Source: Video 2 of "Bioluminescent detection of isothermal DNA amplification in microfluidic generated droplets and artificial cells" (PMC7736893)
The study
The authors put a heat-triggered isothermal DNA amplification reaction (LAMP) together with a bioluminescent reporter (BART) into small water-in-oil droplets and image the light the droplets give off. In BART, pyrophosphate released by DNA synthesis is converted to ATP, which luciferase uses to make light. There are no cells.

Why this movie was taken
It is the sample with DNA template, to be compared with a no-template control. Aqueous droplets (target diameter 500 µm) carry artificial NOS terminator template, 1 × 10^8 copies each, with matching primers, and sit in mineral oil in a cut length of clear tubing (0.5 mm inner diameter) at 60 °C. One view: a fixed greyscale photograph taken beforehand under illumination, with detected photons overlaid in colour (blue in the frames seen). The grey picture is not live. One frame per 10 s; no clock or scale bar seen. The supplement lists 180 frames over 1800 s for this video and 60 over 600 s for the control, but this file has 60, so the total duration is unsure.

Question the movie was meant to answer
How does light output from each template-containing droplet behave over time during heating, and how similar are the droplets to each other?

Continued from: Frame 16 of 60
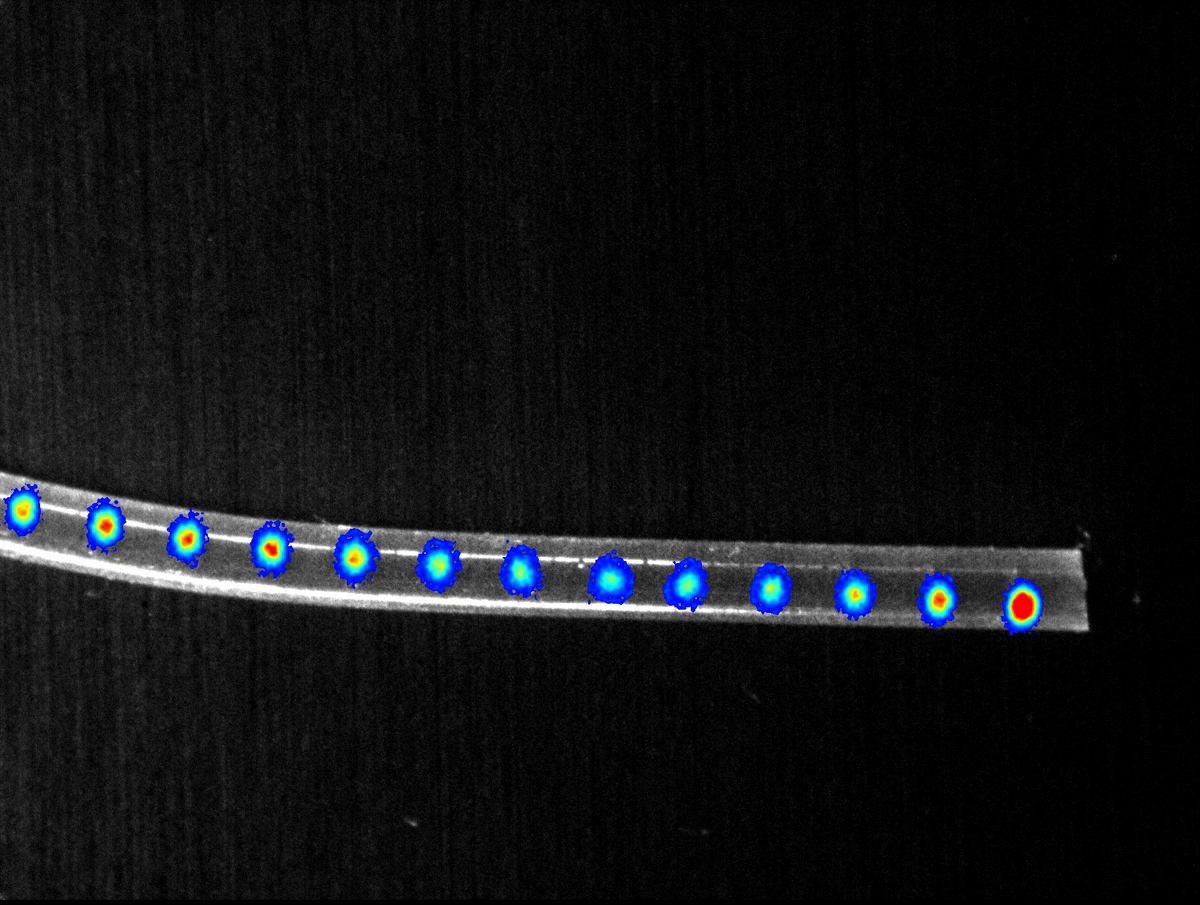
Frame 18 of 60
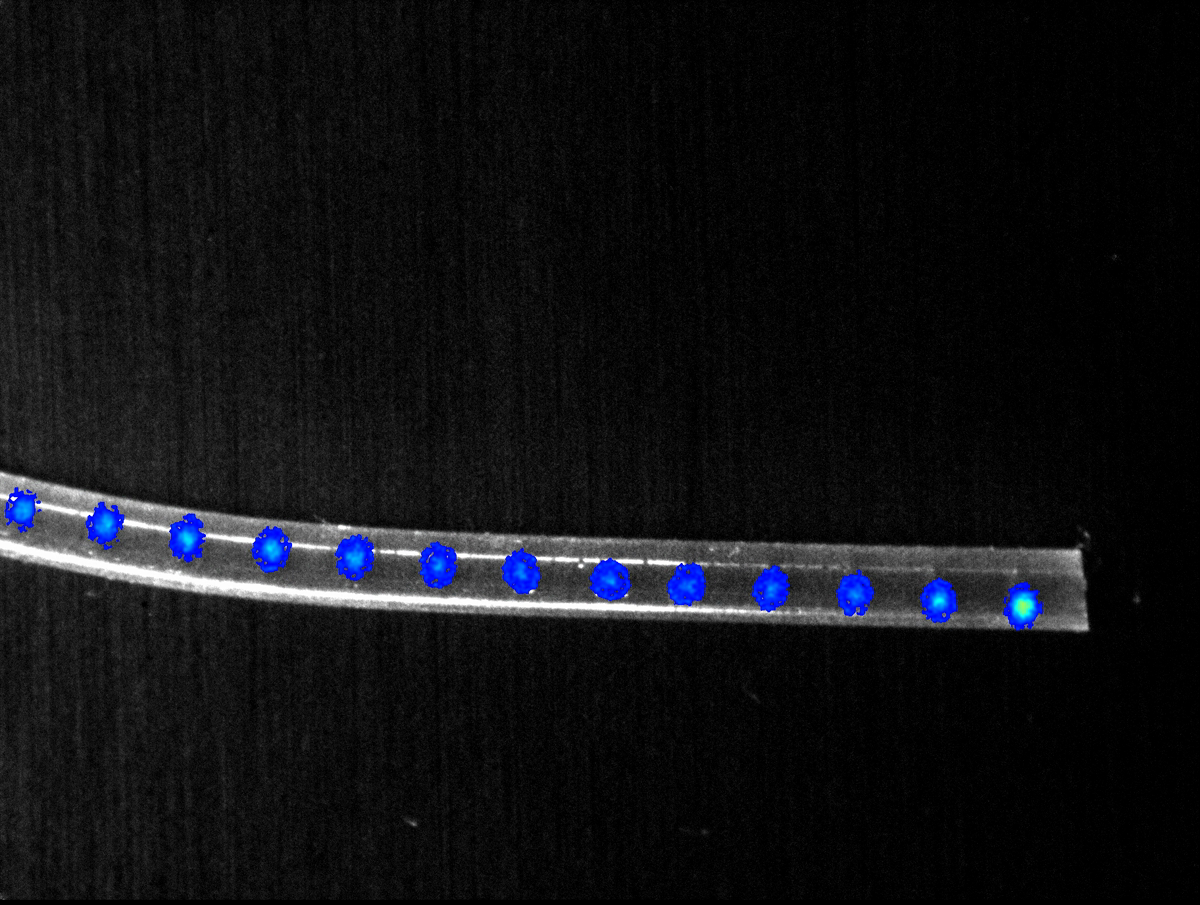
Luciferase output keeps falling in all 13 droplets, but the fall is slowing: the first step takes nearly half of the remaining light, the second about a third, and the middle droplets are nearing a dim glow. Such a fast drop that levels off fits free pyrophosphate holding luciferase back once adenosine phosphosulfate is spent. Light cannot show whether DNA synthesis continues: in bulk BART, further synthesis deepens the fall (PMC2994769). The residual light shows that some luciferase is still active with a substrate, so heat has not destroyed it all.

No droplet saturates now, so outputs can be compared again. The cut-end droplet stays brightest but fades along a similar path, now resembling the middle droplets two frames ago. That supports delayed turnover as a main reason for the spread in the decline. Since this droplet also brightened early, its bright phase lasted longer, about 95 s against 70 s for the middle droplets at one brightness level, so the droplets are not simply time-shifted copies; local temperature, volume or reagent differences remain possible.

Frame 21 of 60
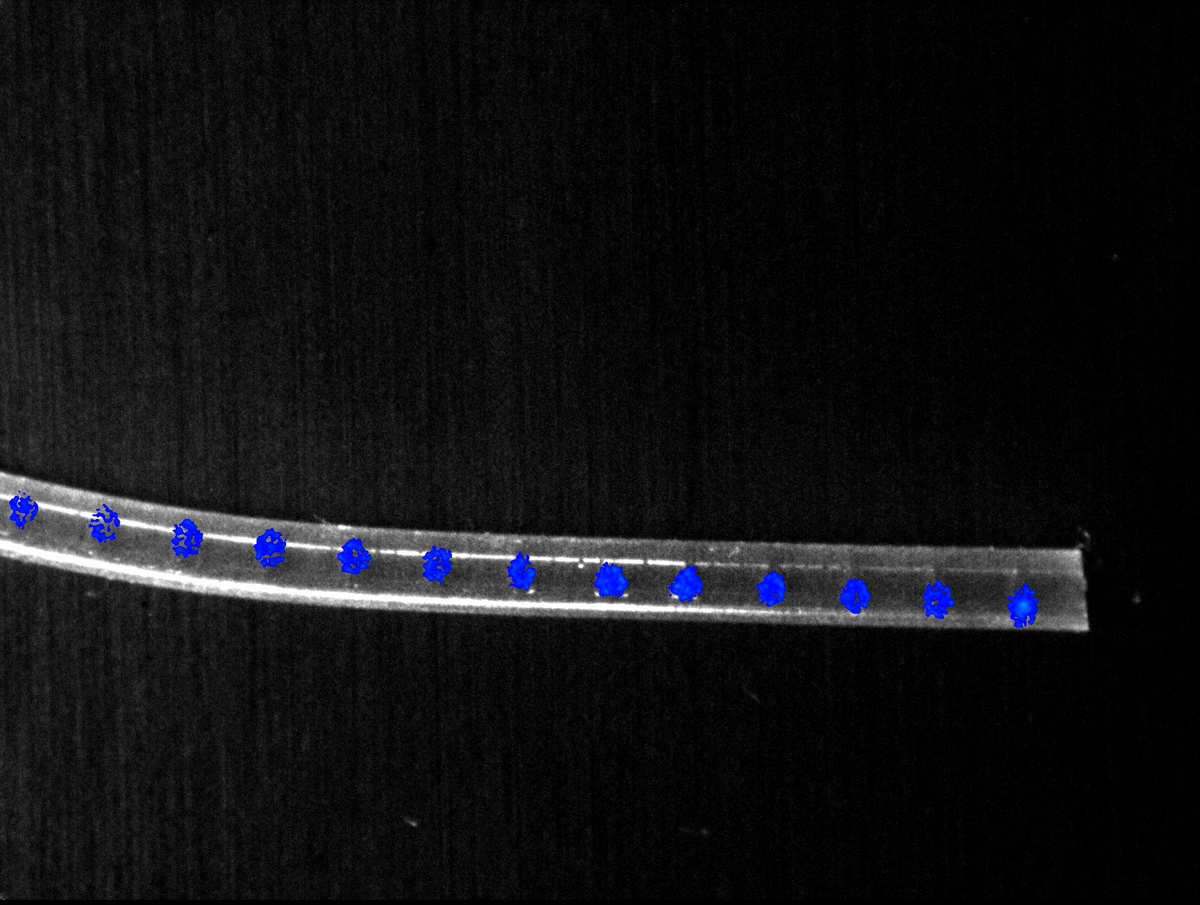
Luciferase is sinking towards a faint residual glow in all 13 droplets after the burst fed by DNA synthesis. The middle droplets fade gently after the first step, while the far-end droplets lose their brighter centres and break into patches. The cut-end droplet remains brightest and alone keeps a clear centre. Accumulated pyrophosphate is probably still inhibiting luciferase, even on the dATP that gave the starting glow. Dim light cannot show whether synthesis has stopped.

The far-end droplets started this interval with brighter centres than the middle ones but end it patchier. A delay towards a shared final level would not by itself make them cross. The same droplets were the patchiest at the start, and the paper's template-free droplets are also dimmest near that edge of the view, so poorer light collection there probably makes their weak glow break up first. It cannot explain why their bright phase ran longer than that of the middle droplets.

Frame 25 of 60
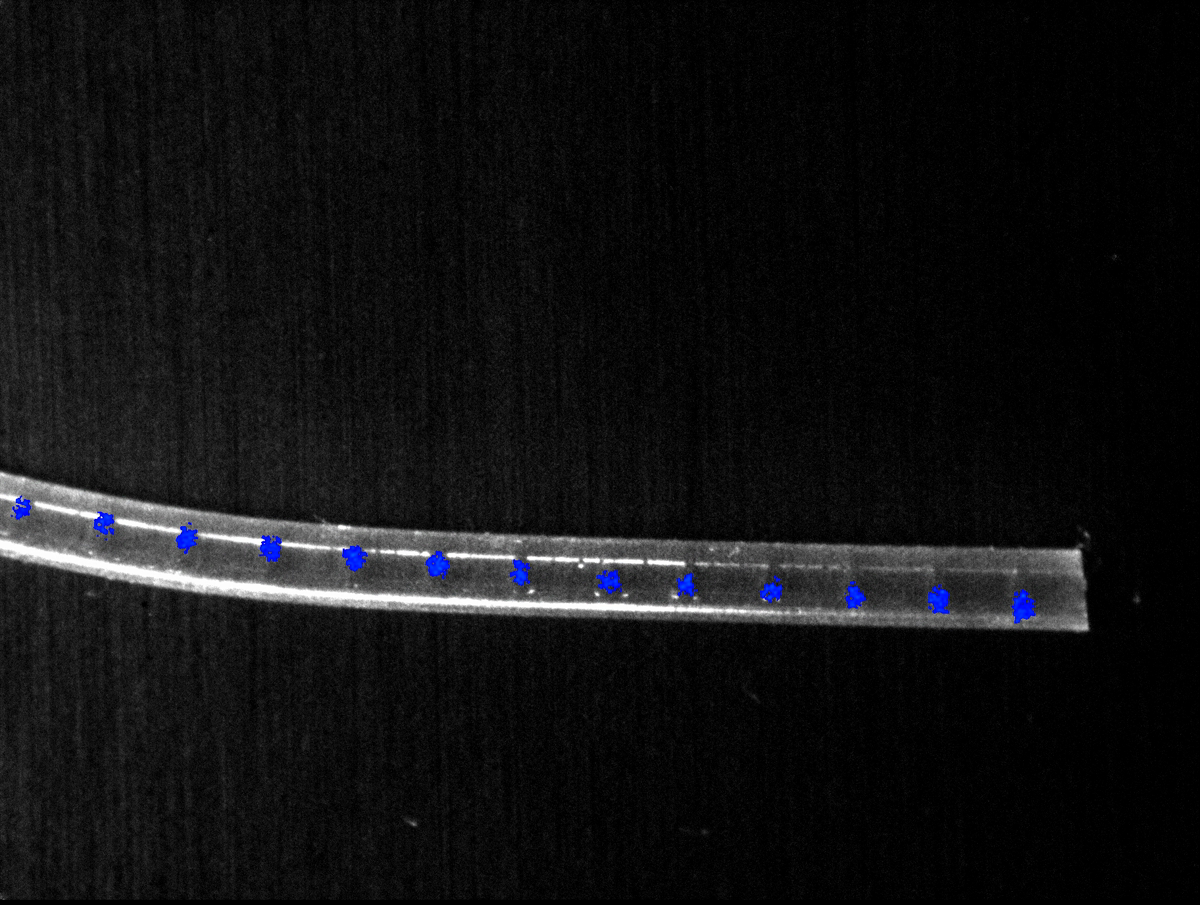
Luciferase output keeps falling slowly in all 13 droplets, roughly halving over these four frames, so the faint glow is not yet a steady floor. The cut-end droplet loses its bright centre in the first step and joins the rest. The middle droplets shrink step by step to small, broken clusters. With the fast collapse over, this gradual decline probably reflects deepening pyrophosphate inhibition, together with dATP used up by copying and ATP used up by luciferase. Loss of luciferase to heat is unlikely to dominate, since the paper's template-free droplets keep glowing for 1800 s; loss of ATP sulfurylase is harder to exclude, because their dATP-fed glow may not need it. The light cannot say whether DNA synthesis has stopped.

The patches become more compact as they fade, and the cut-end droplet passes through the same holed stage before contracting, so patchiness is a poor measure of output near the detection threshold. The 13 reactions are converging on similarly dim light.

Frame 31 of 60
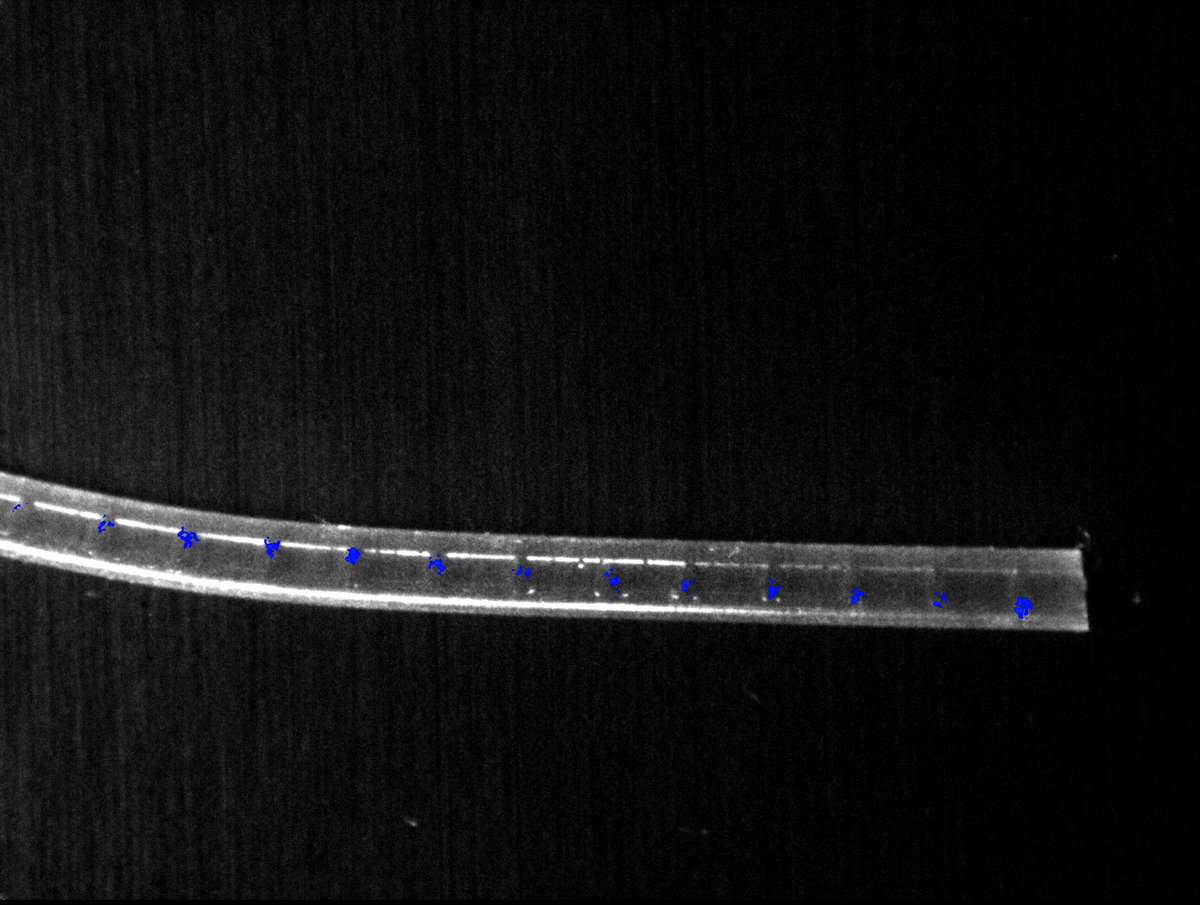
Luciferase output keeps fading in all 13 droplets and is now near the detection threshold: most clusters thin to a few specks over these six frames, and the farthest droplet from the cut end almost disappears. The row is now clearly dimmer than in its first frame, as bulk BART is after its flash (PMC2994769). A fixed level of pyrophosphate inhibition should leave a steady dim glow, so the continuing decline suggests that something is still changing. Inhibition may be deepening as synthesis adds pyrophosphate, or dATP and ATP may be running out. Heat loss of luciferase is unlikely to be the main cause, since template-free droplets hold their glow far longer. The amplified DNA should remain, since BART light does not measure its amount.

Individual clusters shrink and partly recover from one frame to the next, so sparse photon counts explain much of their apparent difference and the current ranking means little. The cut-end droplet is the likely exception, keeping one of the largest clusters in most frames, perhaps because its chemistry ran down slightly later. The others still look broadly alike, and no droplet shows a sustained second rise.

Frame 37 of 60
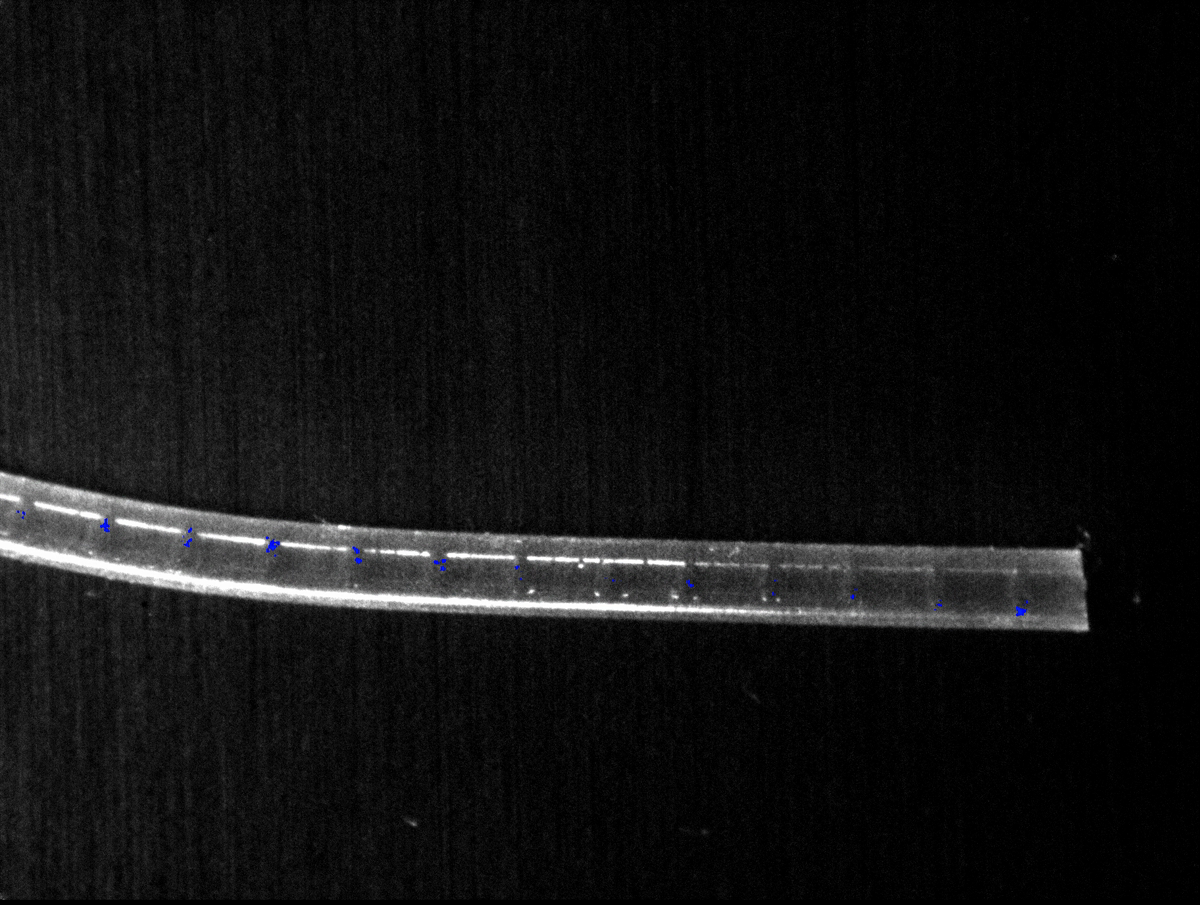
Luciferase output falls by nearly two-thirds over these six frames, although flicker hides the early part. Clusters shrink and partly refill for the first four steps, and the last two frames look clearly sparser. By then the droplets from the middle of the row towards the cut end are down to a few specks each, and one middle droplet is almost undetectable. The cut-end droplet still keeps a compact cluster, as do several in the far half.

Independent photon noise would not readily dim so many neighbouring droplets together, so this part of the row may be slightly further into its shutdown; the middle droplets among them also turned over first. Two frames are too few to be sure, and a small loss can look abrupt at the detection threshold. The farthest droplet, nearly gone before, still emits, so its earlier faintness was not extinction. Continued fading still fits deepening pyrophosphate inhibition or substrate exhaustion, and nothing suggests a new burst of DNA synthesis.

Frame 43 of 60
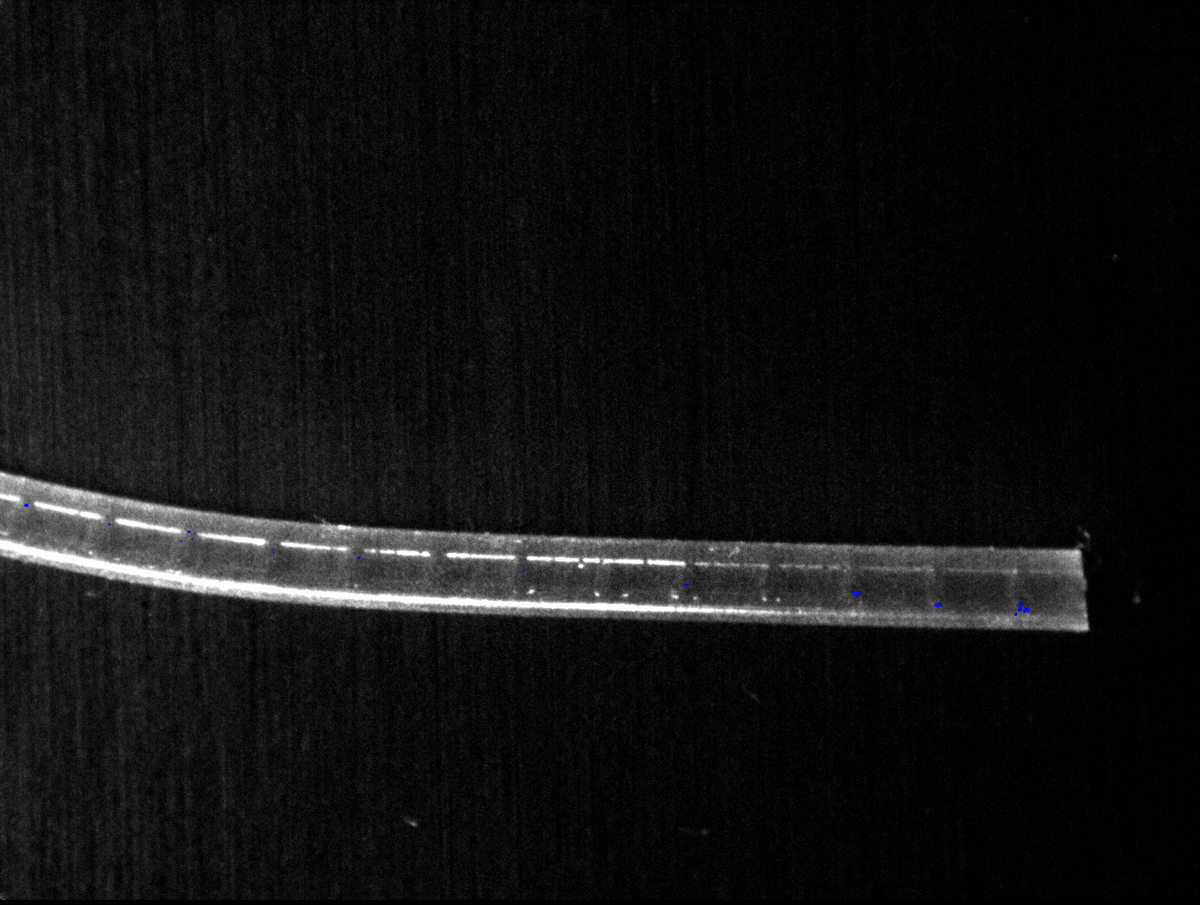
Luciferase is now giving so little light that single frames catch some droplets and miss others, although emission across the row still declines overall. By the current frame, several droplets have no clear signal and most others are down to isolated specks. Deepening pyrophosphate inhibition or exhaustion of dATP and ATP still fits, and the light cannot separate these.

My suggestion that droplets from the middle towards the cut end were failing sooner holds only as an average. Several of them refill within one or two steps, including the one that had almost vanished. Over these six frames together, though, the third to fifth droplets from the far end still give about twice the signal of the middle ones and those just beyond them towards the cut end. In the current frame the far half has little left, while the three nearest the cut end show more; one frame cannot establish a reversal.

The cut-end droplet again has the largest cluster but dips to specks on the way, so any lag in its decline is slight. These brief recoveries do not build, giving no evidence of renewed DNA synthesis.

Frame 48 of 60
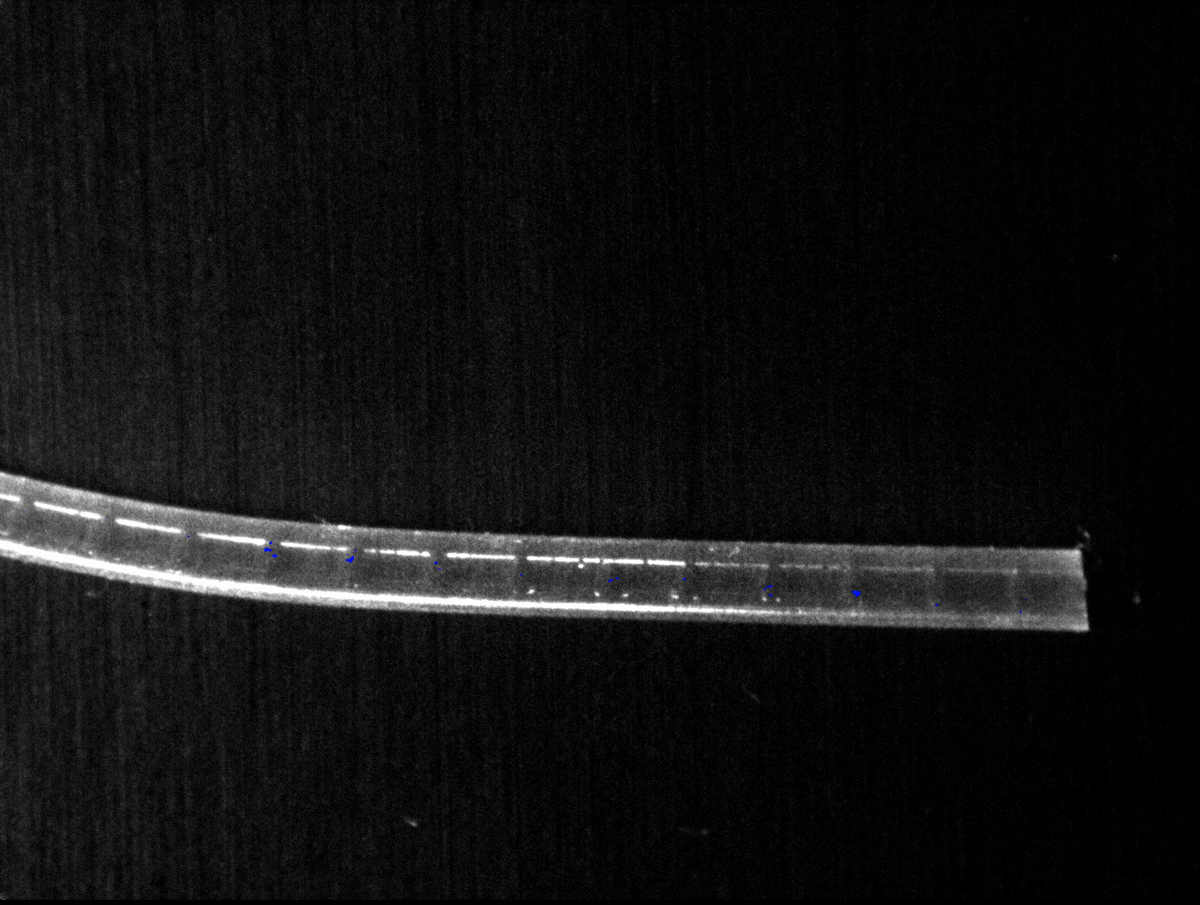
Luciferase is still making light at the edge of detection, with no clear net change over these five frames. Different droplets are caught each time: the third from the cut end shows a compact cluster at the start, has none in some intermediate frames and regains one now, while the three farthest droplets give no clear signal in the current frame. Because such gaps have refilled before, they do not show that those reactions have died.

The cut-end droplet drops, refills, then falls to barely a speck. Averaged over these frames it is still among the brighter few, but so are two in the far half, so it no longer stands apart.

The whole row has probably run down to similarly weak chemistry. So few photons cannot separate a slow further loss from a steady, pyrophosphate-inhibited glow. The paper's template-free droplets still glow steadily after much longer, so this near-darkness follows from amplification more than from time at 60 °C. No droplet brightens persistently, so nothing points to a new burst of DNA synthesis.

